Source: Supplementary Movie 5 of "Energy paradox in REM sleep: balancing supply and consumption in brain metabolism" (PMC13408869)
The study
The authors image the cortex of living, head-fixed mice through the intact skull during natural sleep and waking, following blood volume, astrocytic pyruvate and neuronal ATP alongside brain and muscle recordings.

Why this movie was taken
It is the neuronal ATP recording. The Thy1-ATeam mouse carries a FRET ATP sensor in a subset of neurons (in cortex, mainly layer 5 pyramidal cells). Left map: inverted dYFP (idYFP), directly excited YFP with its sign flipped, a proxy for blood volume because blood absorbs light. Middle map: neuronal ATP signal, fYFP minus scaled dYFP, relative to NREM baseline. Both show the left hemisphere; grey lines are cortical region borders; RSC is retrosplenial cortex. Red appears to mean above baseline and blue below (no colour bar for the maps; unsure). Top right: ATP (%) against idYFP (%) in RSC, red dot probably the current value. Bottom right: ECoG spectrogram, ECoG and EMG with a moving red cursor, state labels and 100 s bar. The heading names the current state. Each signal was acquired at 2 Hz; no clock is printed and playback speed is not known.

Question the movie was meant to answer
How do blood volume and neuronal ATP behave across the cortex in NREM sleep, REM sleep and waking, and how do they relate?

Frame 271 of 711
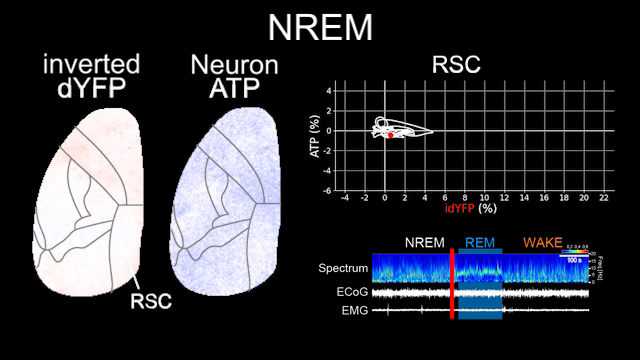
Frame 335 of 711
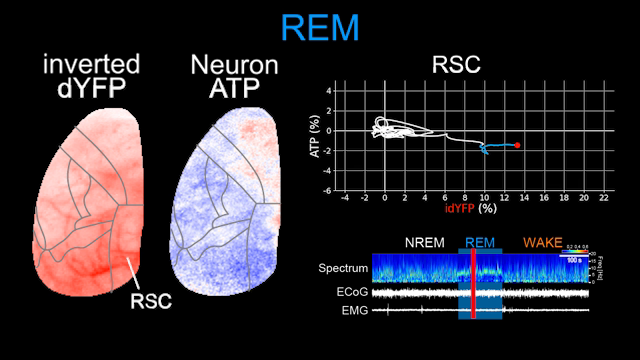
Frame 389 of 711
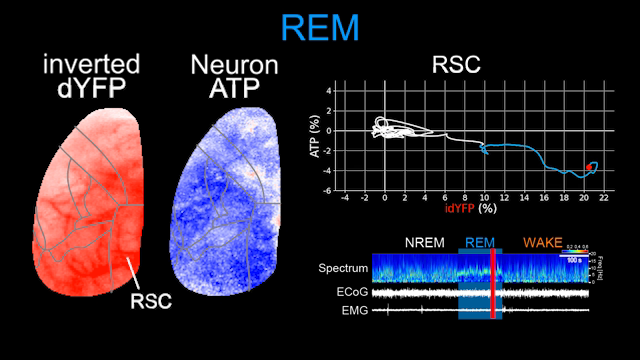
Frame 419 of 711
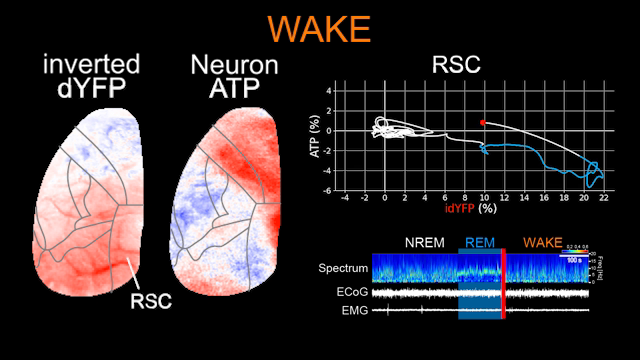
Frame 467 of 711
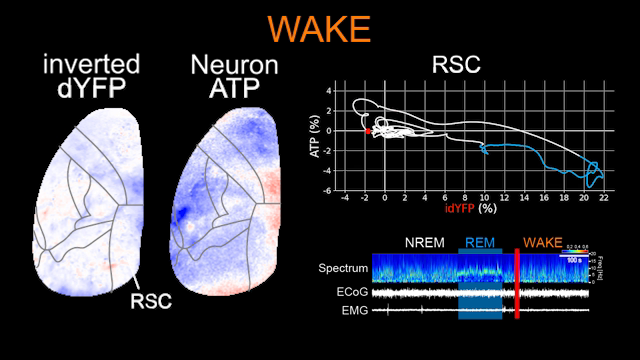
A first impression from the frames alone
REM entry is a staircase in which blood and ATP take turns changing. Seen: blood volume pauses near +10% for roughly 20 s while ATP dips to about -2.3% and recovers to about -1.4%. Blood then rises to about +13% or more with ATP flat, after which ATP falls steeply to about -4% and then more slowly to about -4.6%. A single coupled process should trace a smoother path. Inference: vessel relaxation and the neuronal ATP balance may be under separate controls with different onsets, or REM may contain substages.

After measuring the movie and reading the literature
Blood rises in two steps; ATP wobbles separately
In one sleep episode blood volume rises in two steps around REM onset, as the paper's other recordings also show, and a wobble in the ATP signal, seen in all four cortical regions measured, makes the combined plot look like a staircase.

The tests that would decide the first reader's inference could not be run: single trajectories from many REM episodes, an ATP-insensitive control sensor, and eye or transmitter records. What follows rests on one ATP episode.

As this mouse passes from NREM into REM sleep, cortical vessels widen and the neuronal ATP signal falls. The stepped shape in retrosplenial cortex is real. Blood volume rises from frame 277, stalls at 9.5-10.3% over frames 299-325, and climbs to about 22%. ATP dips to -2.3% at frame 313, recovers to -1.4%, stays flat while blood reaches 14%, then falls to -3.7% by frame 349 and -4.6% by 367. The maps agree. The plateau is about 26 frames; seconds are uncertain because the cursor runs faster in REM.

The blood half recurs: a first rise, a plateau near REM onset and a second rise are seen in 3 of 4 recordings measured, this one and Movies 1 and 2, with only a shoulder in Movie 4. The authors name the pre-REM step and show blood leading ATP over 14 episodes in 3 mice.

The full staircase is seen in 1 of 3 displayed ATP episodes. In Fig. 7b blood has the plateau but ATP stays nearly flat; in Supplementary Fig. 6 ATP swings come later. In this episode, ATP troughs coincide in 4 of 4 regions, at frames 313-315, 367 and 395. A proportional link to blood explains 85% of entry variance; adding real waking or NREM wobble reproduces equal turn-taking in 20% or 9% of overlapping windows.

Some measurements go against my reading. The NREM figure is borderline. In somatosensory and motor areas ATP and blood changes are anticorrelated (-0.62, -0.48), so the wobble is not independent of blood there. ATP also begins to fall before the REM heading, so 'blood first' is not clean here.

I infer a two-step blood rise overlaid with a widespread ATP-signal wobble (about 70%). Separate control is plausible and already suggested by the authors. REM substages are untested. Oxygenation, pH or a shared optical error may feed the wobble; the authors concede hemodynamics is not fully excluded, although static scaling alone fails because ATP moves at near-constant blood volume.

Fig. 8f and 8h plot this trajectory without discussing the reversals. The nearest outside paper, rat ultrasound PMC6299136, shows uneven REM blood volume without ATP. What is left as new is small: whether ATP swings inside REM recur and are metabolic.

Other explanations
(a) Vessel and ATP processes under partly separate control with different onsets: about 50%, compatible with the above. For: dYFP precedes ATP over 14 episodes in 3 mice (Fig 7d); authors say so in their reply. Against: in this episode ATP already falls from -0.4 to -1.3% before the REM heading, so the order is not clean. Mechanism untested.
(b) Discrete REM substages locked to each step: about 7%. No eye, pupil or transmitter record; theta alignment unusable.
(c) Oxygenation, pH or shared optical error in fYFP minus scaled dYFP contributing to the wobble: about 30%. High cross-region correlation and the anticorrelation with blood in SSu and MOs are what such an error could give. The scale is fitted in NREM and extrapolated; reviewers asked for an insensitive control sensor and authors concede residual analysis cannot fully exclude hemodynamics. Against: ATP moves 0.9 points at nearly constant idYFP in RSC, so static scaling error is not the sole cause; nitroprusside gives the opposite sign.
(d) Plot artefact: under 5%.

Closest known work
PMC13408869 (source, opened, passages and figures): same episode plotted; onset order reported; the only thing left undiscussed is the ATP reversal inside REM in this episode.
PMC6299136 (opened, passages), nearest outside paper: rat functional ultrasound, REM blood volume divides into tonic moderate levels and phasic surges. Same: uneven blood volume within REM. Differs: no ATP; transient surges rather than an entry step.
PMC9705305 (opened, passages): cortex activated in phasic bouts in REM; no metabolite.
PMC7758068 (opened, passages): mouse NREM-to-REM slow rise in total hemoglobin (45 to 75 uM) and arteriole dilation 20 to 40%, averaged; no ATP, no plateau in the passages read.
PMC9653484 (abstract only): occipital and retrosplenial activation in REM.

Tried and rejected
Plot glitch (maps agree). Single lagged link (10-frame lag raises R2 only from 0.85 to 0.88). Static scaling error alone. Aligning steps to theta: abandoned, cursor speed changes in REM. Fig 8e time base: inconsistent with movie heading, not used. Movie 4 as a test of alternation: pyruvate and blood rise together. Could not be run: per-episode count over all ATP episodes, insensitive control sensor, eye movement or transmitter alignment.

